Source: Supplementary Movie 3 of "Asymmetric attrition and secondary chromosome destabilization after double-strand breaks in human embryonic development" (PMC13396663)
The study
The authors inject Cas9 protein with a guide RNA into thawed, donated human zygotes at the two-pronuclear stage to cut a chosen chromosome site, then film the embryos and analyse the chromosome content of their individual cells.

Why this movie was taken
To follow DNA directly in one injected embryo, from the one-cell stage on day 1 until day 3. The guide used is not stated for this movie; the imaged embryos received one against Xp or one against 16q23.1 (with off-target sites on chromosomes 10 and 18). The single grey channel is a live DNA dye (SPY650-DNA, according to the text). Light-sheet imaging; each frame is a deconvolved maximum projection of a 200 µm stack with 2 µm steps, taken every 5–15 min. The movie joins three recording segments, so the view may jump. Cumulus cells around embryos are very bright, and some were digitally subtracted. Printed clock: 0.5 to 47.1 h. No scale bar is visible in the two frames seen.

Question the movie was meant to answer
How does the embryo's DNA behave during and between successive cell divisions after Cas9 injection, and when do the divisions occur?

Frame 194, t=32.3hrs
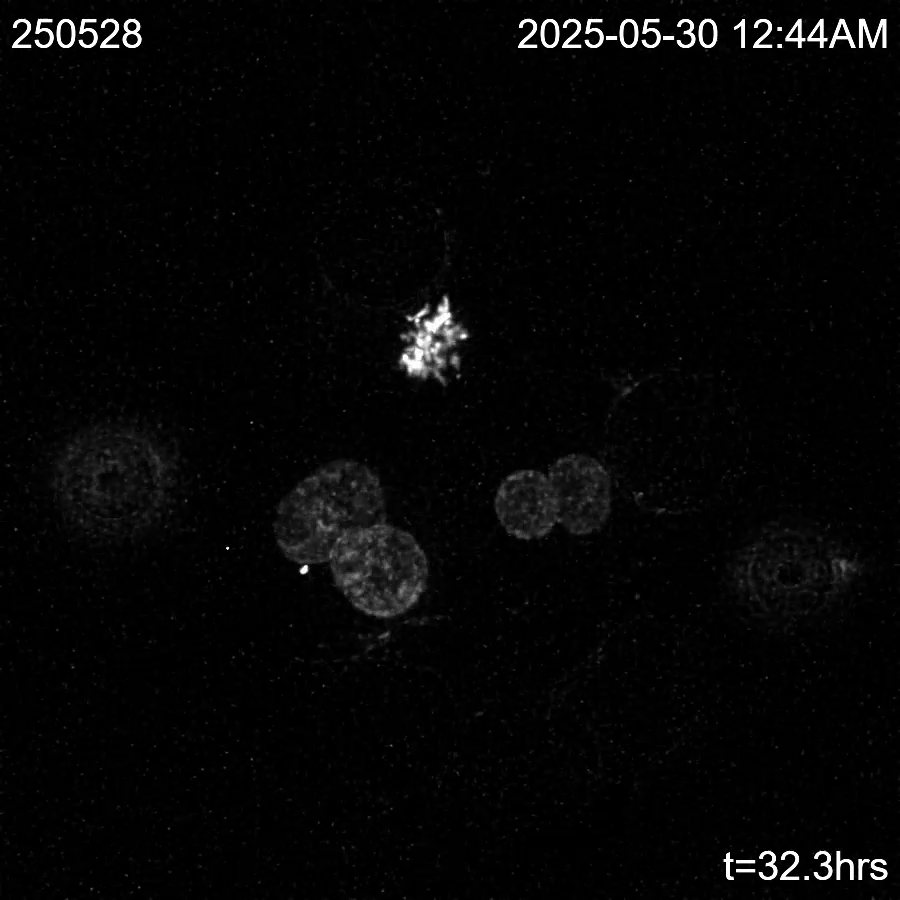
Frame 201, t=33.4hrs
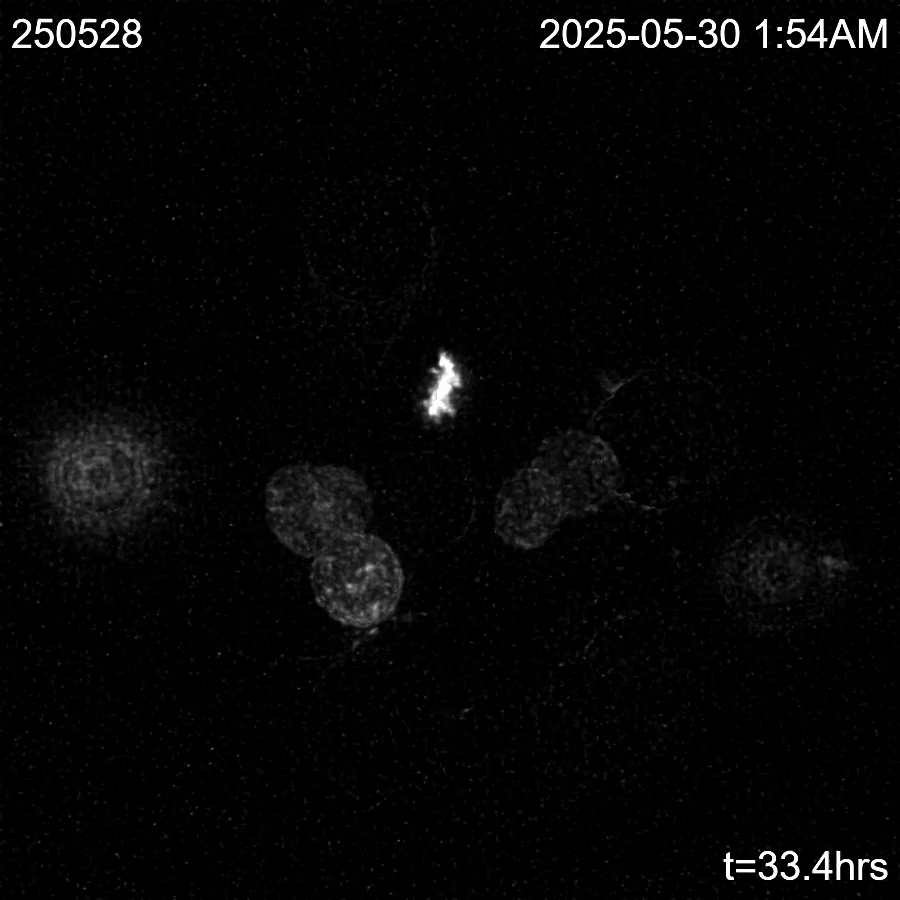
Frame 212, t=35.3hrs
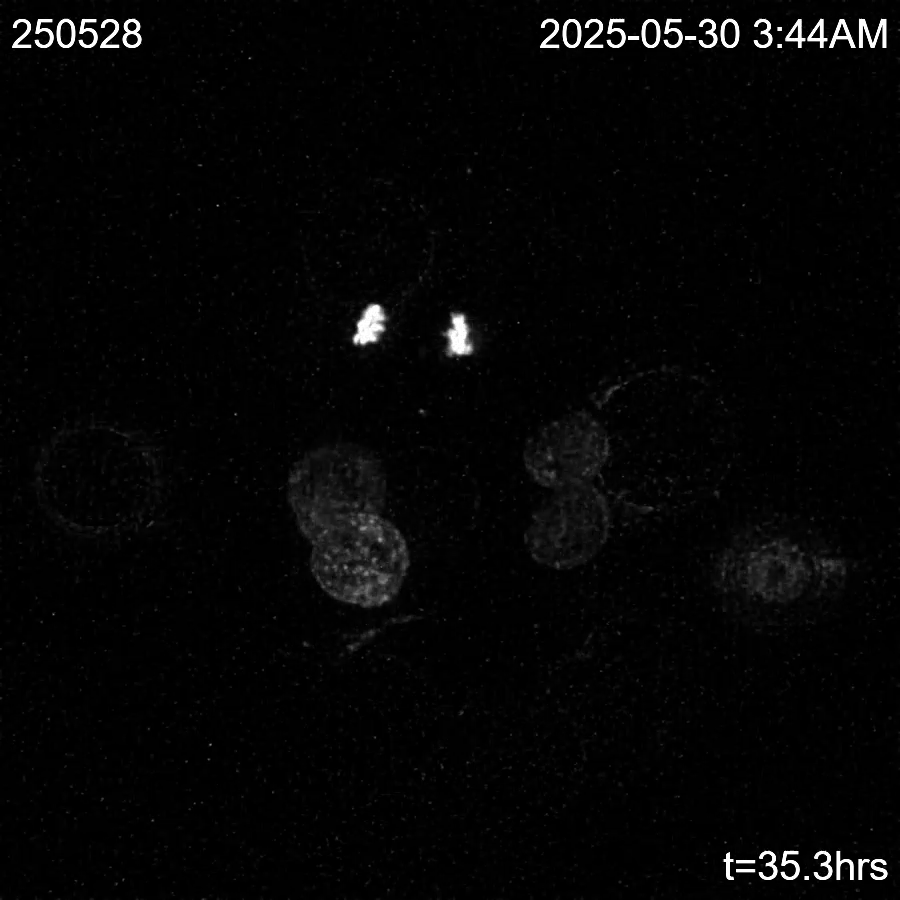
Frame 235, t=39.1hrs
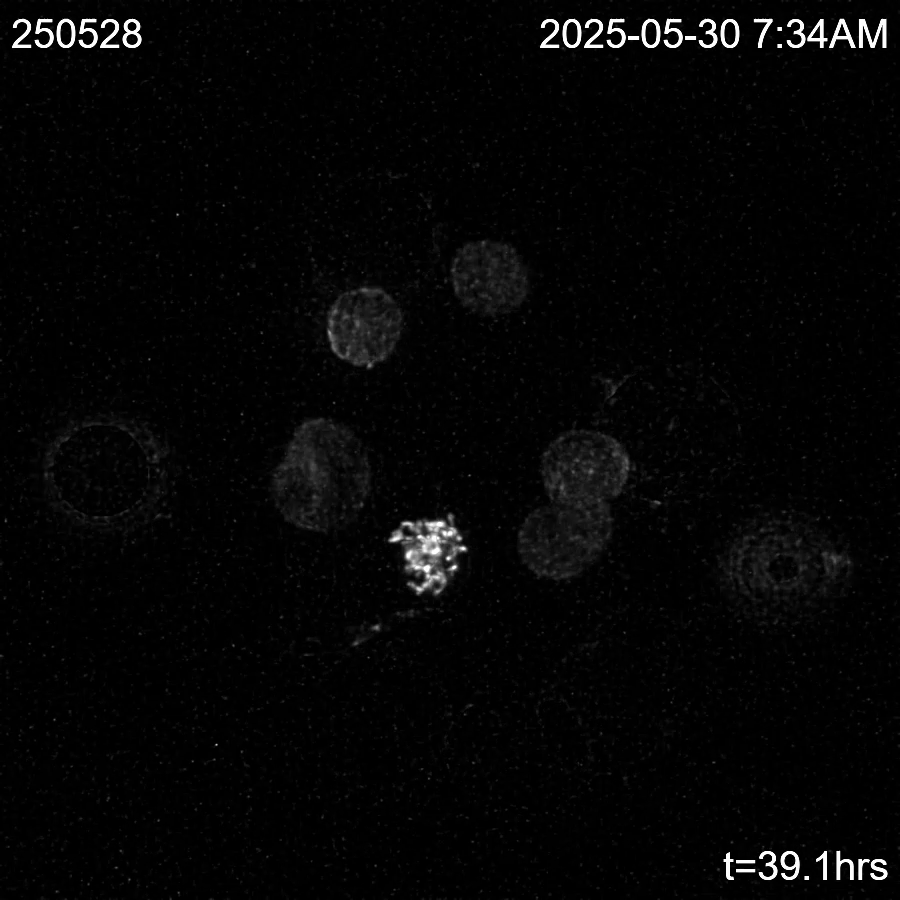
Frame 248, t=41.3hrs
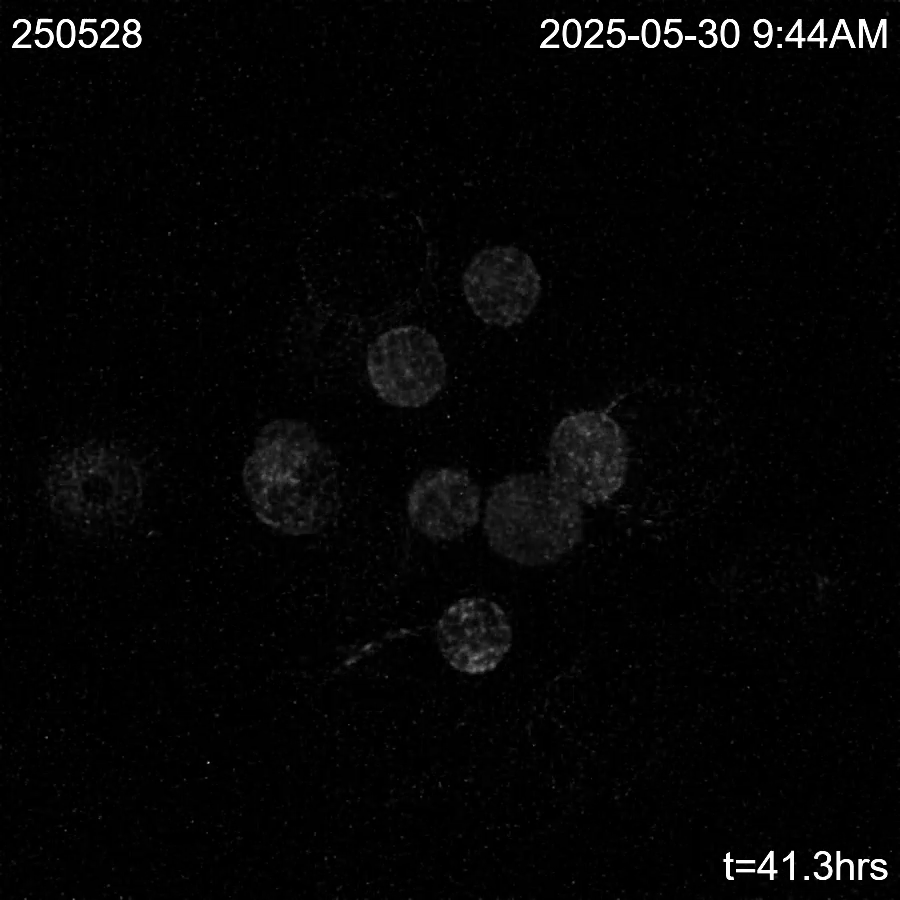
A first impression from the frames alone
DNA speck stays off the spindle after a three-hour metaphase and later sits beside one daughter nucleus. Seen: a speck lies near the extended midplane at 34.9-35.3 h. At 35.1 and 35.3 h it stays roughly the same distance from the spindle centre, more than a plate length away, while the two sets move apart. A small round body then settles beside one daughter, and a body is visible there again at about 40.3-40.8 h. Established: DNA without a functional centromere is not pulled poleward. Inference: its distance from the axis suggests a body left out of the plate in the cytoplasm rather than a laggard between poles, perhaps the small body seen beside this nucleus before mitosis. That would be a fragment passed unsegregated through a whole division. Whether it is linked to the long metaphase is unknown.

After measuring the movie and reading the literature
Two specks mistaken for one at division
In one dividing cell of a Cas9-injected human embryo, a dot far off the spindle and a separate lagging piece between the separating chromosomes are seen in the same two frames; the lagging piece, already shown in the paper's Fig. 4J, is the likelier source of the small body later beside one daughter nucleus, and an injected-control movie-style check shows bright off-spindle particles also occur in the normal control embryo.

The first reader saw a speck off the spindle in a late third mitosis and took the small body later beside one daughter nucleus to be the same thing: a fragment without a centromere, carried through division unsegregated. What cannot be tested comes first. The movie is a flat projection with no cell outlines or centromere label, so neither the speck's cell nor its nature can be shown. This is one division.

The speck is real. In frames 210-212 it exceeds all 2000 empty-field apertures per frame. It appears at the plate edge in frame 209, then lies about 59, 84 and 81 pixels from the spindle centre as the chromosome sets part.

The join between the two sightings is doubtful. In both testable frames, 211 and 212, a second spot lies between the chromosome sets while the speck is far away; none of 150 searched empty boxes is as bright, though in 212 the margin is small and in 211 the spot touches the right set. The daughter's body continues from that second spot with a 35-pixel step. The off-axis speck would need 67 pixels in ten minutes after moving 15-26 per frame. Brightness speaks the other way: the off-axis speck matches the later body better. I put the two-body reading at about 0.7.

The paper already shows this division. Fig. 4J arrows the spot between the sets, then the body beside the lower nucleus 5.5 h later. The authors call it a lagging chromosome; the lower daughter gained centric chromosome 16 and its sister lost the whole chromosome. Neither gained distal 16q, which argues against an inherited acentric 16q fragment but not against pieces of chromosomes 10 or 18. The speck appears to lie just outside the published crop.

A check of the controls weakened the remaining claim. One third mitosis in Movie 6 is clean, but a bright rod lies off the spindle at two overlapping later divisions of that normal embryo. An off-spindle particle alone is therefore not evidence of a Cas9 fragment, and I give the dot about 0.5 of being this cell's DNA. Dissociated fragments are reported elsewhere in this embryo (Fig. 4F, L) and are seen in Movie 4. Passive inheritance of micronuclei by one daughter is known in human and mouse blastocysts.

The mitosis, about 3.2 h, is the longest of four third mitoses in this movie, although the paper describes normal kinetics. One case cannot connect the delay to either body. What is left as new is an unmarked dot, seen for three to four frames.

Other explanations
A. First reader's account, one acentric body off the spindle passed whole to one daughter: about 0.2. For: brightness match 212 to 213; a body lay beside this nucleus before mitosis (184-193); passive inheritance is common. Against: two bodies coexist; 67 px step against 15-26 px earlier; compact then broad; neither daughter gained distal 16q (Fig. 4K). The karyotype does not exclude acentric pieces of chromosomes 10 or 18, or DNA lost before collection.
B. Off-axis dot is debris or in another cell: about 0.45. For: bright debris drifts through many frames; control has a bright off-spindle rod; dot vanishes after 212. Against: it starts at the plate edge and stays near the midplane.
C. Noise or hot pixel: under 0.03; it moves and exceeds every null aperture in three consecutive frames. A fixed hot pixel near (450,406) is present but stays put.
D. Off-axis dot is the pre-mitotic body: open, about 0.3; similar in 193 and 210 (2185, 2254) but undetected for about 15 frames between.

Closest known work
Nearest: PMC13396663 (opened; source), same division and same daughter body, read as a lagging centric chromosome; only the off-axis speck is unmarked. PMC7618924 (opened): human and mouse blastocysts, micronuclei stay apart from the chromosomes through M phase and are mostly inherited by one daughter; later stage, no induced break. PMC10307639 (opened): acentric fragments from micronuclei cluster in mitosis and go to one daughter, in cultured human cells. PMC9643329 (opened): lagging chromosomes forming micronuclei and extended prometaphase/metaphase at the first human mitosis. PMC4725495, unilateral micronucleus inheritance in mouse embryos: could not be opened; title seen in the reference list of PMC10875028 (opened). Left as new: one unmarked off-axis dot, seen for 3-4 frames, of unproven nature.

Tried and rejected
Linking speck and daughter body as one track (67 px step while another body is present; brightness alone favours it). Noise (exceeds null). Control absence as support: my first check used one of the control's third mitoses; looking at the others found an off-spindle rod, so that support is withdrawn. Automatic speck counts around mitoses: nuclear edges and debris dominate, not used as rates. Automatic mitosis durations: tracks merge in places and frames repeat at segment joins, so only visually read cases are given. Long metaphase linked to the DNA body: one event, no causal test.

